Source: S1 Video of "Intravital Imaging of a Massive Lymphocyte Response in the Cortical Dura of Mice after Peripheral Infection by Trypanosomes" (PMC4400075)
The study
The authors use a two-photon microscope to image through the thinned skull of living, anaesthetised C57BL/6 reporter mice, with and without infection by Trypanosoma brucei brucei, and examine immune cells and parasites in the meninges and superficial cortex.

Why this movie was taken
It is part of the baseline description, in an uninfected mouse. EYFP is expressed under the CD11c promoter, which marks myeloid dendritic cells and a small sub-population of macrophages (yellow). The colours are not spelled out in this caption; in a companion image of the paper, magenta is the blood vessels (injected plasma marker) and blue is second harmonic signal indicating the proximity of the skull (collagen also gives this signal). Single panel, excitation 960 nm. The printed clock runs from 0 to 19 min 30.6 s over 40 frames, so about 30 s apart. Scale bar 38 µm. Whether each frame is a single plane or a projection is not stated.

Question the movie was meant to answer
What shape do CD11c+ cells have in the meninges of an uninfected mouse, where are they relative to blood vessels, and what, if anything, do they do over about 20 min?

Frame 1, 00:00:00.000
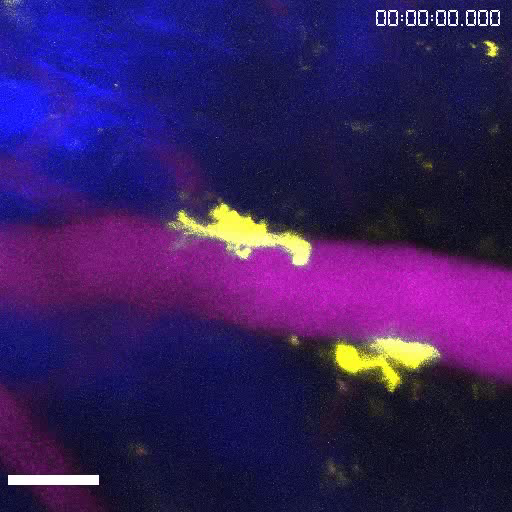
In the meninges of this uninfected mouse, resident myeloid cells sit along the blood vessels, where, from other work, they sample antigen and debris and can later present antigen to T cells. EYFP from the CD11c promoter reports dendritic cells and a few macrophages, and it cannot tell the two apart or separate a resident from a recent arrival. The injected plasma marker fills a vessel about 40 µm wide, probably a meningeal venule or vein, and smaller branches lie nearby. Second harmonic signal on one side comes from skull or dural collagen, so the tissue is probably tilted relative to the focal plane.

At the start, the CD11c+ cells are few and hug the large vessel. One, roughly 60 µm long, lies along its wall with a knobbly body, a forked end and a blunt, hooked process reaching over the lumen's outline. On the opposite wall, a rounded body with a short branch abuts a flatter body, either two touching cells or one lobed cell. Their overlap with plasma does not show they are inside the vessel; elongated, branched shapes suggest perivascular cells, not circulating ones. Plasma marker appears largely confined to vessels. The movie will test whether these cells crawl, only move their processes, or stay still.

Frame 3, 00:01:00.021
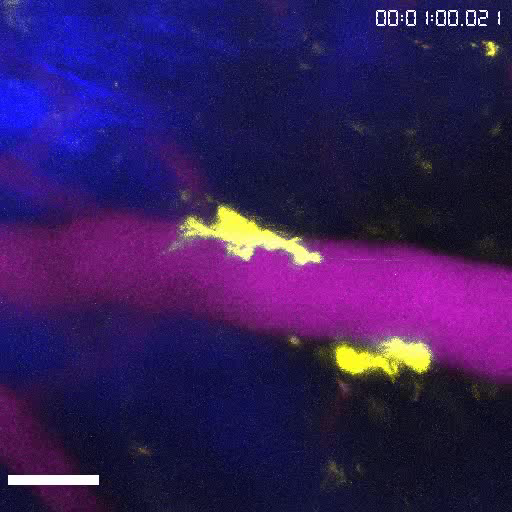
The CD11c+ cells are already remodelling their processes within the first minute, while their main bodies stay at the vessel wall. In the elongated cell, the blunt hook opens out and its tip pushes about 5 µm further along the wall. At the forked pole the two prongs do opposite things: the bright one draws in by about 4 µm, while the fainter one, which lies over the vessel outline, reaches about 3 µm further out. On the opposite wall, the flatter body pulls back its far end by about 3 µm and thickens within the first 30 s. The neighbouring branch shortens over both intervals, to a small stub. The vessels hold their position and the changes run in different directions, so tissue drift cannot explain them, although part of a process could have tilted out of focus.

Advances and withdrawals of several micrometres in a minute fit actin-driven protrusion paired with actomyosin retraction, which is probably how these cells probe the perivascular space. Because one pole extends and withdraws at the same time, the elongated cell shows no clear front and rear yet, and one minute is too short to rule out a crawl.

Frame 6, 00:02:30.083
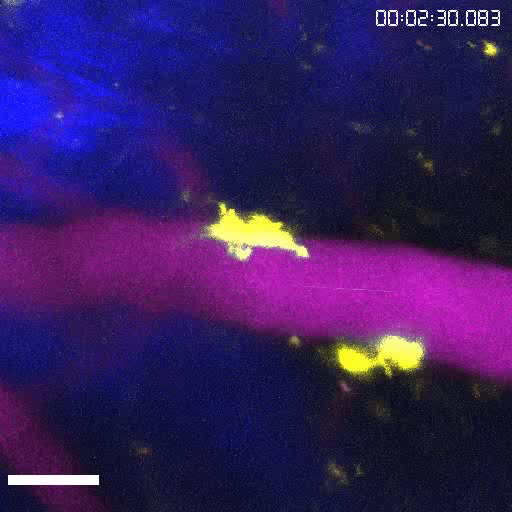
The elongated CD11c+ cell now gathers itself in from both poles, which weakens the idea that it was starting to crawl. Its advancing tip pulls back about 6 µm, mostly within the first 30 s, while the forked end withdraws about 12 µm, mainly during the last minute. The cell shortens from about 60 to 43 µm, its middle thickens, and a thin spike appears beside the small vessel branch. Shortening with thickening suggests actomyosin contraction drawing process contents into the body, though some process may have left the focal plane. A side knob persists over the vessel, probably marking a more stable attachment.

On the opposite wall, the flatter body stretches along the vessel by about 5 µm, then retracts past its starting edge and rounds up within a minute. Its rounded neighbour barely moves. Such independent behaviour favours two touching cells over one lobed cell, but a narrow bridge keeps this unproven.

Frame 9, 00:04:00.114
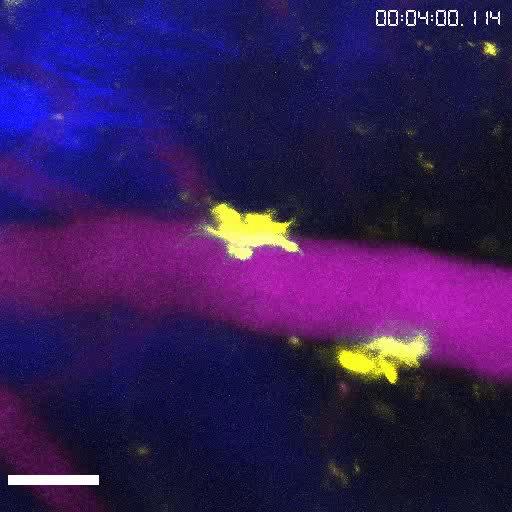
The elongated CD11c+ cell keeps shortening along the wall while it puts out new processes, whereas the far-wall body spreads again; neither moves its main body off the vessel. The elongated cell goes from about 44 to 40 µm in length. Its process along the wall thins to a thread by 3:30 while the tip retreats only about 3 µm, then is a blunt process again 30 s later. This probably reflects cytoplasm draining back and refilling a tip still held to the wall, although tilting through focus could mimic it. By 4:00 a pointed process projects away from the vessel, the spike beside the small branch has broadened into a lobe, and the gap in the side knob has filled. Probing therefore continues within an overall contraction.

On the opposite wall, the rounded-up body spreads about 2 µm along the vessel, with ragged edges. The stub between the bodies regrows about 3 µm into a thick, club-shaped process pointing away from the vessel. Its base now appears to join the otherwise steady rounded cell, so its owner remains uncertain. Steady bodies with reversible processes favour local surveillance over migration so far.

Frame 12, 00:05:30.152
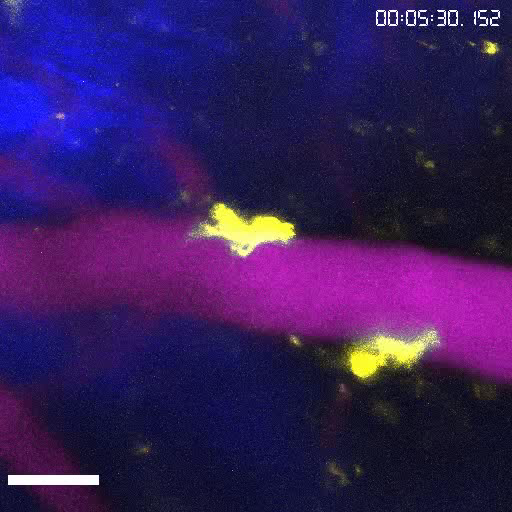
The CD11c+ cells retract their fine processes while staying on the vessel. In the elongated cell, the pointed process facing away from the vessel is gone by 4:30 and the one along the wall thins to a thread, as it did at 3:30. This time it does not refill: by 5:00 the thread is gone, leaving a blunt, smooth end. Thinning can therefore end in withdrawal, probably when the tip's adhesion lets go. The side knob persists and its gap reopens, leaving a small ring. That could be a folded ruffle or a vacuole excluding EYFP, but no cargo is visible.

On the opposite wall, the club-shaped process collapses to a thin stub by 4:30, and the rounded cell then compacts from an oval to a near-sphere, its far edge drawing in about 5 µm toward its neighbour. That sequence hints that the club was its process, and shows this cell is not simply quiescent. From 5:00 its flatter neighbour extends a tapered process about 3 µm along the vessel. A rear edge drawn in while the far end advances is what one crawling cell would show, but two bodies changing shape independently would look the same over 90 s.

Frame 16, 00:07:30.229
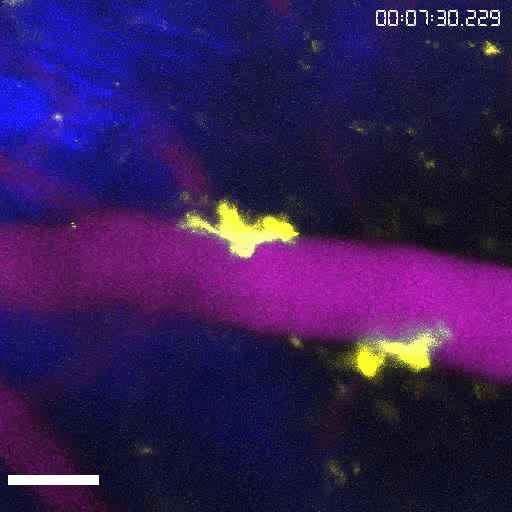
The CD11c+ cells redistribute their contents into newly advancing processes, so their probing shifts from one part of the cell to another while vessel contact is kept. In the elongated cell, the pole beside the small vessel branch sends out a process, most of it between 6:00 and 6:30. It has gained about 7 µm by 7:30 and ends in a swollen tip on a thin neck, which probably means cytoplasm collects where actin is pushing the membrane out. The cell lengthens again from about 40 to 48 µm. The blunt opposite end sharpens with little advance. The side knob's gap fills again, and this repeated opening and closing favours a folding ruffle over a lasting vacuole.

On the opposite wall, the flatter body's tapered process broadens and lengthens by about 3 µm, and the rear edge of the rounded cell draws in another 2 µm. The centre of the far-wall signal moves about 4 µm forward along the vessel, the first clear hint of a crawling step. The rounded cell narrows slightly, and the junction between the bodies thins to a strand along the vessel. That separation supports two cells without proving it, because a strand could be cytoplasm or contact.

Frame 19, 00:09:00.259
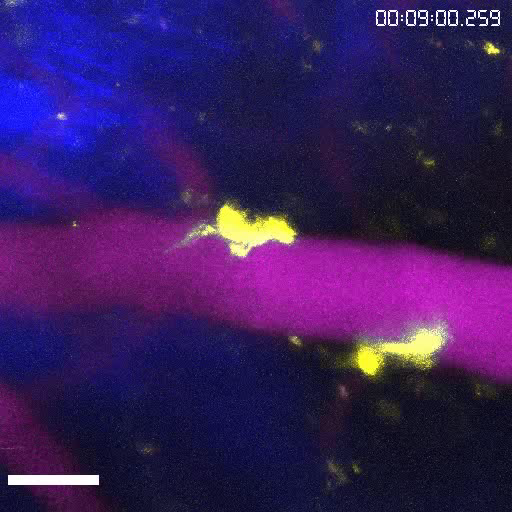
The CD11c+ cells move their contents toward and over the vessel outline while their anchored parts stay put. In the elongated cell, the swollen tip beside the small branch collapses by 8:30. A much finer thread extends from the same process across the vessel's outline from 8:00, ending by 9:00 about 25 µm from the thick body. The thread ends within 1–2 µm of the place that the faint prong of the fork reached at 1:00, so the cell is probably probing the same stretch of wall again. Its faintness means little cytoplasm, or partly out-of-focus membrane. It probably follows the outer wall, and nothing here shows it entering blood. The side knob narrows and its gap reopens, consistent with a folding ruffle.

On the opposite wall, the flatter body fills its dim leading process: the part over the vessel brightens from 8:00 while the part facing away fades. The tip gains almost no ground, and a strand about 13 µm long still joins the unmoving rounded cell. The suspected crawling step therefore looks more like transfer of cytoplasm into an existing protrusion, although tilting in depth could contribute.

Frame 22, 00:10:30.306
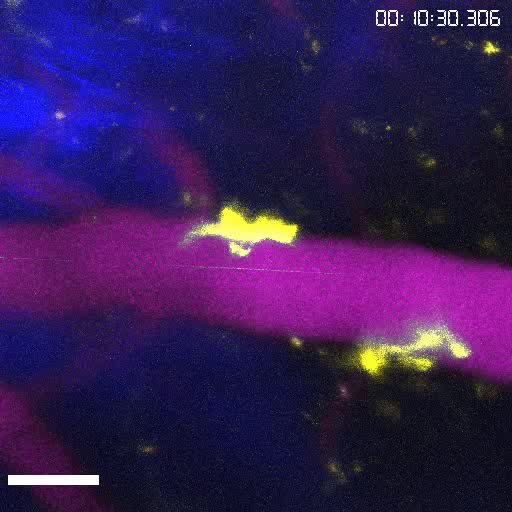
The flatter CD11c+ cell changes from a compact body into a forked one, turning its pooled cytoplasm into separate probes. It broadens slightly by 9:30. By 10:00 a new tip hooks beyond its leading end, a second prong separates on the side facing away from the vessel, and a short faint spur points over the vessel, dimming within 30 s. By 10:30 the vessel-side arm has gained roughly 10 µm and ends in a bright swelling, while the middle thins and dims. Loading the protrusion therefore preceded real advance, probably through actin-driven extension, although some of the dimming could be membrane leaving focus. The strand to the rounded cell persists and that cell's rear edge moves less than 2 µm. The centre of the far-wall signal has gone about 4 µm forward, so the branching also carries mass along the vessel.

The elongated cell repeats its long thread: the end draws back about 5 µm by 9:30, reaches out 3–4 µm again at 10:00, and is withdrawn by 10:30. The base of that process then thickens and merges smoothly with the body. The cell is probably reinforcing part of the probe while its tip comes and goes, again without leaving the wall.

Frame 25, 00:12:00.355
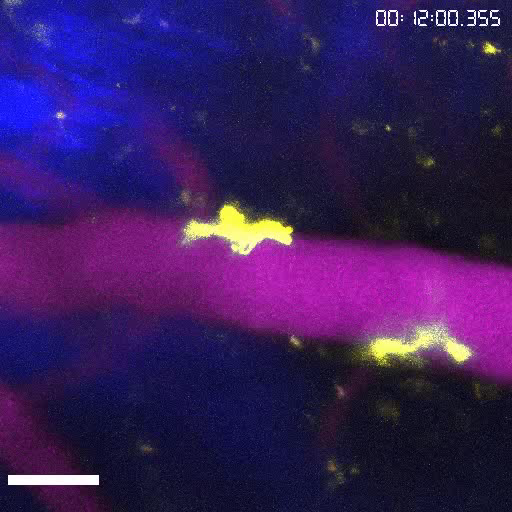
The rounded CD11c+ body on the far wall, almost still since about 6:00, begins to move its mass along the strand, while the second prong of its forked neighbour withdraws. The prong facing away from the vessel dims by 11:00 and is nearly gone by 12:00. The rounded body spreads and its bright centre shifts about 7 µm toward the vessel and the fork, while the strand thickens into a continuous band. The leading tip hardly advances, so the rear appears to be catching up. This revives the crawling step and weakens my two-cell reading: one lobed cell drawing in its trailing part now fits at least as well, although a tilt in focus could contribute. From 11:30 a faint haze stretches over the vessel outline, and by 12:00 traces of it lie most of the way to the opposite wall, probably a thin, out-of-focus process.

The elongated cell fills its probe beside the small branch, which tapers out about 3 µm further over the vessel outline at 11:30 and is thick and blunt by 12:00, with no lasting gain in reach. Its opposite end retracts about 2 µm, suggesting cytoplasm is redistributed within an anchored cell.

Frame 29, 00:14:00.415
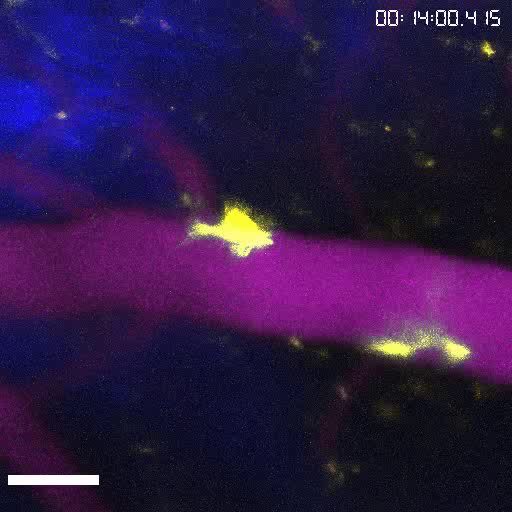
The elongated CD11c+ cell is contracting into a compact body, withdrawing one pole while the other keeps probing. The end away from the small branch holds until 12:30, then pulls back about 8 µm at a nearly even 2–3 µm per 30 s. The body thickens on the side facing away from the vessel as the cell shortens from about 45 to 35 µm. Even withdrawal probably means sustained actomyosin tension drawing the pole in, without a sudden release of adhesion. The opposite process briefly tapers over the vessel outline at 12:30, becomes blunt by 13:00, then thins again with a faint thread at its tip. The side knob's gap closes again but the knob stays, consistent with a lasting attachment.

On the far wall, the rounded body flattens into a spindle along the vessel. The leading tip gains about 2 µm by 12:30, then advances no further, and the band between them dims relative to both ends. The crawling step I revived has therefore stalled, and cell number stays unresolved. The haze over the vessel lengthens into a faint streak by 13:00, ending a few micrometres short of the opposite wall, and persists, favouring a thin process. All signals, including plasma and second harmonic, drop by 10–20% between 13:30 and 14:00, so part of the last shrinkage is imaging.

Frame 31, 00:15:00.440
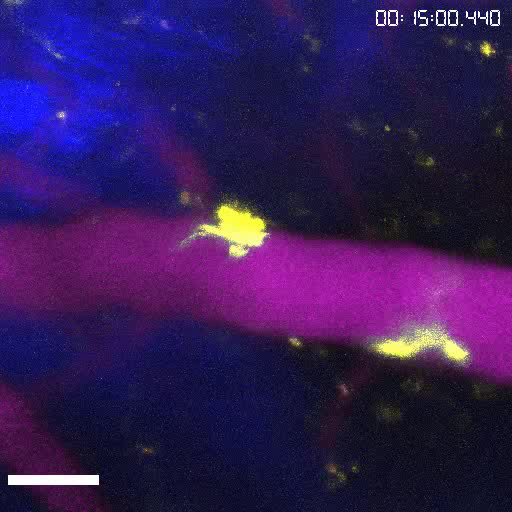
The elongated CD11c+ cell keeps contracting into a compact body while its one remaining probe thins out but stays extended. The faint thread over the vessel outline gains about 4 µm by 14:30 and holds there, while the thick, EYFP-filled part behind it draws back by about as much. Cytoplasm is probably draining into the body while a membrane-thin tip stays attached, so body contraction does not require every probe to let go. The opposite end retracts another 2–3 µm, and the side facing away from the vessel swells into broad lobes. The side knob rounds up on a narrow neck, still at the wall.

On the far wall, the band between the two bodies stays dim until 14:30, then refills into a bright, continuous arch by 15:00, and the streak over the vessel widens at its base. The whole image brightens slightly, but the band gains more than the ends do. Renewed flow through one lobed cell fits well, although a shift in focus could mimic it. The leading tip makes no lasting advance, so the crawling step remains stalled.

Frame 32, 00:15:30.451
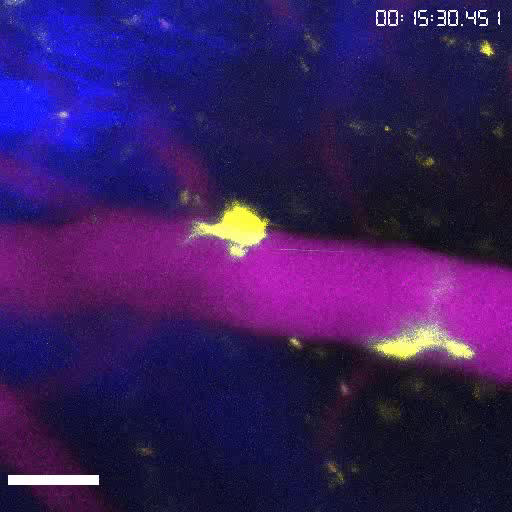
The elongated CD11c+ cell refills the base of its remaining probe while giving up the far end of the thread it had kept attached. The thick, EYFP-filled part beside the small branch advances about 2 µm, whereas the faint tip over the vessel outline pulls back about 3 µm. The attachment I inferred at 15:00 was therefore brief, unless the tip left focus. The lobes facing away from the vessel merge into one smooth dome, probably as cortical tension draws short ruffles back into the body. The side knob stays in place on its narrow neck.

On the far wall, the bright arch merges with the larger, spindle-shaped end but pinches where it meets the smaller one, which elongates and swings toward the vessel, its tip moving about 2–3 µm. Cytoplasm probably still passes between them, but the pinch keeps cell number unresolved. The streak over the vessel narrows into a more defined strand, supporting a real process. Both cells keep their hold on the vessel, and neither body advances over these 30 s.

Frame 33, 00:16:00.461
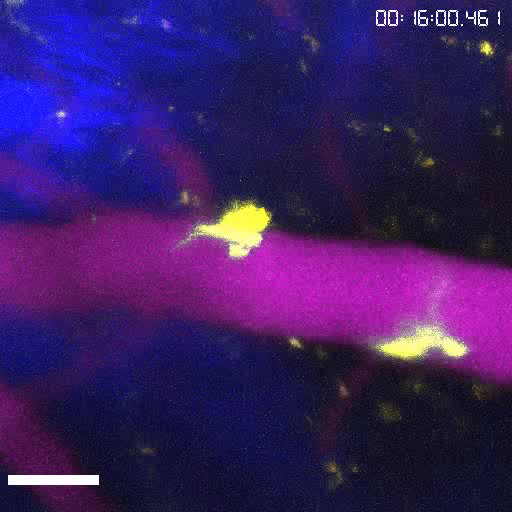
The elongated CD11c+ cell probes again from its thread and also spreads over the vessel outline at its side knob. The thread's visible end reappears about 3 µm farther out, roughly where it stood at 15:00 and in earlier probes, while the thick part behind it slims without advancing. My inference that the attachment was brief is therefore less secure: the tip may have regrown by actin-driven extension, or it may have stayed put and left focus. The side knob loses its narrow neck and becomes broader as the dome becomes narrower and slanted, with a notch between them. Cytoplasm has probably moved from the dome into this lasting contact.

On the far wall, the smaller end draws in by 2–3 µm and the larger one by about 1 µm, while the pinch beside the smaller end fills into a broader bridge. Contraction toward a shared middle favours one lobed cell, without excluding two touching cells. The strand over the vessel persists, and both anchorages hold.

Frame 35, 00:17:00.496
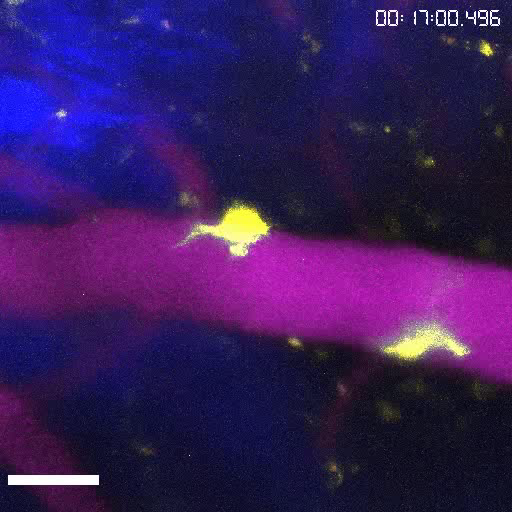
The elongated CD11c+ cell draws cytoplasm back out of its side knob while its long thread holds its reach. The knob is still a broad lobe at 16:30, then by 17:00 narrows from about 10 to 8 µm, regains a short neck, and the body above it rounds into a more even dome. The lobe was therefore a temporary filling of a lasting contact, probably emptied by cortical tension. The thread's end stays within a micrometre or two of its place throughout, supporting a tip held at the vessel's outer wall. The pole away from the small branch sharpens to a point along the wall, perhaps the start of another probe.

On the far wall, the larger end tapers and draws in another 3 µm by 17:00, and the smaller end slims without retreating, still joined by one continuous arch. The strand over the vessel fades over the last 30 s, probably by withdrawing or leaving focus, although the whole image also dims. Both anchorages still hold.

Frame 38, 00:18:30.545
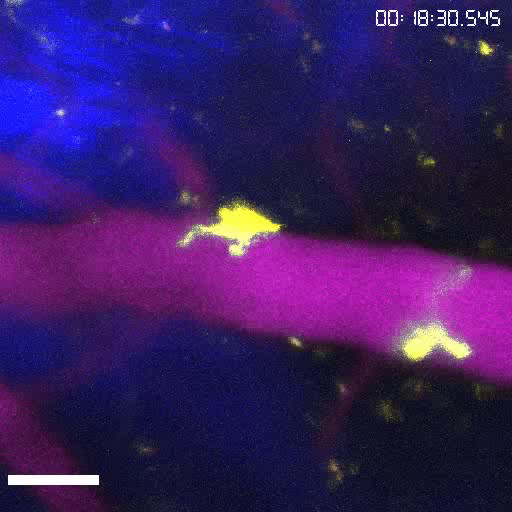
The far-wall CD11c+ body pulls in its larger end while filling the long process that spans the vessel. That end retracts by about 6 µm, fastest in the first 30 s, and rounds up; the smaller end swells into a club without moving, and the notch between them deepens into a V. The strand over the vessel sharpens from a haze and by 18:30 ends in a brighter tip about 30 µm from the body, near the opposite edge of the vessel outline. Actomyosin contraction is probably pushing cytoplasm into the parts that remain, though a focus shift could add to the strand's sharpening. The fading I read at 17:00 was therefore not a lasting withdrawal. The process probably arches over the outer wall.

The elongated cell's sharpened pole does become a probe, advancing about 4 µm along the wall at a steady pace, probably by actin-driven extension. Its opposite thread fills into a thicker process with a blunt tip and nearly unchanged reach. The side knob shrinks but stays, so the cell stretches at both ends around a fixed contact.

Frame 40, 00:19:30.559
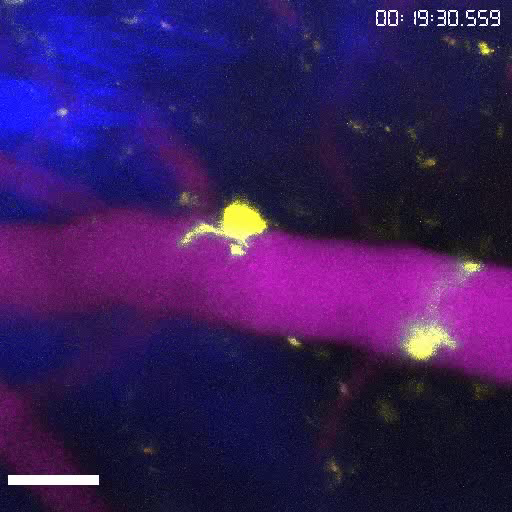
The far-wall CD11c+ body now spans the vessel with a process that reaches the opposite wall, while it withdraws a competing arm. The tip of the process becomes compact and bright by 19:00, then spreads about 3 µm along that wall, and the strand behind it stays faint. A bright foot beyond a dim middle fits a process arching around the outer wall and returning to focus, although a separate cell touched by its tip is not excluded. The body's arm farther from the elongated cell shrinks by about 7 µm to a spike and the rest rounds up. This contraction into one mass favours one lobed cell.

The elongated cell's new probe along the wall holds until 19:00, then retracts about 6 µm within 30 s, probably as adhesion fails under actomyosin tension. The opposite thread and side knob remain. Over 19.5 minutes both cells stay at the vessel while their processes turn over, but with different outcomes. The elongated cell probes in place. The far-wall signal has moved: its rear edge lies about 28 µm farther along the vessel than at the start and its centre about 16 µm, which is what slow crawling of one cell would give.

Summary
CD11c+ cells, dendritic cells or a few macrophages, sit along a meningeal vessel about 40–45 µm wide and probe around it with processes that extend and retract by several micrometres per minute. Such turnover is probably driven by actin protrusion and actomyosin contraction; dendritic cells in other settings put out several competing protrusions and retract the losers by local actomyosin contraction (PMC7265309). The elongated cell shortens from about 60 to 37 µm by 5:00, lengthens to 48 µm by 7:30, then from 12:30 contracts to a compact body of about 31 µm with one thin probe, which it keeps renewing. Its body centre shifts by only about 5 µm.

The far-wall body or bodies move. Between 4:00 and 12:30 the centre of the EYFP signal advances about 15 µm along the vessel, near 2 µm/min, as the front extends and forks by 10:30. The centre then stays nearly still while the rear draws in, from about 14 µm at 12:00 to 28 µm at 19:30 from its starting place. The signal also shifts about 10 µm across, from partly beside the vessel to over its outline. A faint process spreads over the vessel from 11:30, comes within a few micrometres of the opposite wall by 13:00, and ends there in a bright foot by 19:00.

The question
The movie answers partly. Shape is clear but changeable: elongated and knobbly or lobed at 0:00, forked by 10:30, compact with thin processes at 19:30. Both bright sites stay against the large vessel in every frame. Their form and persistence favour a perivascular position, whereas single-frame streaks inside the lumen (7:00, 10:30, 16:30) are probably objects swept along by blood. Without depth information an intraluminal part cannot be excluded. Behaviour is clear for processes, which remodel throughout. One cell stays in place and the far-wall signal moves, but whether that is one crawling cell or two cells rearranging is unresolved. In another reporter line, CD11c+ dendritic-like cells in superficial cortex also remodel over minutes and sometimes translocate faster than 2 µm/min (PMC3567047). Two sites cannot represent the population. EYFP cannot separate dendritic cells from macrophages, and elongation does not help, because perivascular meningeal macrophages are also rod-shaped (PMC13171100).

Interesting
1. The far-wall process spans the vessel and ends in a bright foot on the other wall (18:30–19:30). It could let one cell sample a whole vessel circumference. I am fairly confident of the process, less of its continuity with the foot. Test: z-stacks with a labelled endothelium or basement membrane, and sparse labelling of single cells.

2. The elongated cell's thin thread keeps returning to nearly the same place over the vessel (1:00, 9:00, 10:00, 11:30, 12:30, 14:30–17:00, 19:00), and its side knob persists while the gap in it opens and closes. These may be durable contacts, a folding ruffle, or a preferred site of sampling. The repetition is well supported, function speculative. Test: faster volumetric imaging with an actin reporter, fluid tracer and integrin blockade.

3. Both sites end more compact than they began. This could be chance, loss of adhesion, or a response to laser exposure, skull thinning or anaesthesia. Small side vessels brighten over roughly the first 10 min and then hold, probably a slow focus drift that ended before the elongated cell compacted, so focus alone is an unlikely cause there. A brief overall dimming at 14:00 recovers. Test: many cells at varied laser power and imaging intervals, with depth stacks before and after.

